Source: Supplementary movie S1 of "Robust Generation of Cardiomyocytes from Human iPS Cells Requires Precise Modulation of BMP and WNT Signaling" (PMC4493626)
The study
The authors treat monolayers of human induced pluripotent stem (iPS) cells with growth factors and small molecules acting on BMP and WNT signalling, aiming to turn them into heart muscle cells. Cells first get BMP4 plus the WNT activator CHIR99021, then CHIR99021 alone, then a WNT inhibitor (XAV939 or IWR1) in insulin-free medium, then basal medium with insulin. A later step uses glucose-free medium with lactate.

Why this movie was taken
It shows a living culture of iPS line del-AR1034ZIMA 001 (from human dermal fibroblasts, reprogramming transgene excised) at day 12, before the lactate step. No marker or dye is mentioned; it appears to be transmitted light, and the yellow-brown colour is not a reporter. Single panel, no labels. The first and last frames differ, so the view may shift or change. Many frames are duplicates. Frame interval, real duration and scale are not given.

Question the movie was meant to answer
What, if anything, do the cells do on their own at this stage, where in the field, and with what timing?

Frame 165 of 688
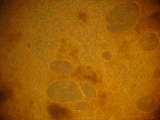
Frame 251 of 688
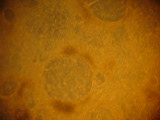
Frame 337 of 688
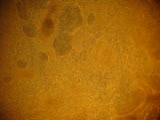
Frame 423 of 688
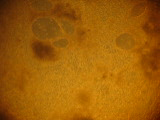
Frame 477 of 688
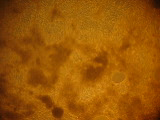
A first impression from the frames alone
The sheet shortens along one axis and stretches along the other, so the assumed contraction phase could be a stretch. Seen: each time the largest gap goes low and wide (165, 393, 423), the small gaps beside it flatten along the same axis; in the opposite phase (157, 177, 432) they stand taller. By eye on the contact sheets, the small spot left of the site and the rounded mound to its right are about 6% farther apart at 165 than at 157 and 177, and similarly far apart at 393, while spacing in the perpendicular direction shrinks by about a tenth. The transverse widening thus involves the surrounding tissue as well as the holes, and the axis is the same on both visits. Inference: either local cardiomyocytes are aligned and shorten along one axis, or muscle to the sides, partly out of view, pulls this area sideways and it narrows passively. The second reading challenges the notes' assumption that flattened means locally contracted.

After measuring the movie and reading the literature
Beating heart-cell sheet shortens one way, then widens
At one spot in a sheet of beating stem-cell-derived heart cells, every strongly flattened frame measured (14 of 14) is shortened by about a tenth or more in one direction while the sideways widening varies and peaks at another moment of the beat, which fits local contraction better than a sideways pull alone, although no test of contraction itself was possible.

What could not be tested comes first. This movie has no calcium or sarcomere signal and no frame interval, S2 could not be decoded, and everything below concerns one site in one movie.

Day-12 human iPS-derived heart cells form a sheet with clear gaps that switch between tall and low shapes. The first reader saw surrounding tissue widen as the gaps flatten, and asked whether 'flattened' might mean stretched rather than contracted.

The observation is real. After correcting for fixed dark corners, the landmarks on either side move apart horizontally by 7.0% at frame 165 and 6.0% at 393, though only 3.4% and 4.5% as straight-line distance, while vertical spacing at 165 shrinks 13.6%. Fourteen of 29 non-reference frames are strongly flat, selected by vertical shortening of at least 10%. Shortening persists in 14 of 14 (7-12%) when gap pixels are removed, so it belongs to the tissue. Horizontal widening is positive in 14 of 14 but above quiet-field noise in only 7. The shortening axis lies 59-80 degrees from horizontal in all 14, but moves to 71-97 degrees in the seven first-visit frames with another reference frame.

Shortening and widening are not locked. Folded on about 5.2 frames per beat (R2 0.66, shuffled maximum 0.44), they peak about 47 degrees of the cycle apart, and 36-44 degrees on the later visit. A 3.24-frame beat fits equally and reverses the order.

For the interpretation, a conventional sheet pulled sideways shortens no more than half as much as it stretches. Here shortening exceeds half the stretch in 14 of 14 frames, and exceeds the stretch itself in 9 of 14 (8 of 14 in tissue alone). Against this, five frames show stretch equal to or above shortening, tissue area rises slightly in four, area loss clears the largest control value in only 2 of 14 tissue-only frames, and a perforated sheet can break the half rule. Flanks are compressed when the site is widest, so neighbours may add to the widening. Local active shortening remains the best reading at about 60%; a purely passive stretch about 18%. Cause and cell alignment are untested.

The source paper calls the movie only spontaneous beating; no figure or supplement opened shows its mechanics. The nearest opened paper maps a compressed centre beside stretched tissue in beating cardiomyocytes; another models cells stretching neighbours. What is left as new is the timing offset between two axes at one site.

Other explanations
1) Purely passive sideways pull: about 18% as sole cause, about 50% as a contributor. For: 5/14 frames with stretch at least equal to shortening; slight tissue area gain in 4/14; horizontal compression of flanks in 165/171 (edges unreliable); under the 3.24-frame alias widening comes first. Against: ratio above 0.5 in 14/14; 397 shortens 12-15% with 2% horizontal widening and 11-15% area loss.
2) Tall is the contraction (horizontal shortening), flat is rest: about 15%. For: rest is not independently marked. Against: area including gaps is largest in the tall phase; tissue-only area is so in only 10/14 comparisons.
3) Camera, rolling shutter, tilt or focus as main cause: about 5%. Against: strain differs across one image, is periodic and recurs at the same tissue; a textured control over gaps in the quiet field lacks it. Tilt may still bias area.
4) Static vignetting: did corrupt my first tracking; removed by flat-fielding; result survived.

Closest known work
Nearest: PMC6895104 (opened, passages): strain maps of beating cardiomyocyte tissue with compression at the centre, tension on either side, principal strains over time, and net local area loss as possible contraction origin. Same: coexisting shortening and stretch, area loss. Left as new: at one gap-bearing site, stretch on the other axis peaks at a different moment from shortening; I did not see this in the passages read.
PMC9299844 (opened, passages): hiPSC-CM monolayers on rigid plastic are multiphasic; a 1D model has strong cells shortening and adjacent weaker cells stretched in one beat. Same mechanism class; no axis-resolved strain in passages read.
PMC7511828 (opened, passages): motion vectors in hiPSC-CM sheets; suggests a passively stretched central region, inferred from relaxation motion.
PMC3984432, PMC5754453, PMC5805275: listings only, not opened.

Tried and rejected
Tracking without flat-field correction gave false flank compression and wrong mound positions. First second-visit script returned nothing, redone. Threshold segmentation failed in about half of second-visit frames; radial gap area is too noisy and was not used. Even frames to break the alias were not available: the viewer returned odd frames. My earlier claim that area loss alone rules out passive pull was narrowed after a check: only 10/14 tissue-only frames lose area and only 2/14 beyond the largest control value.

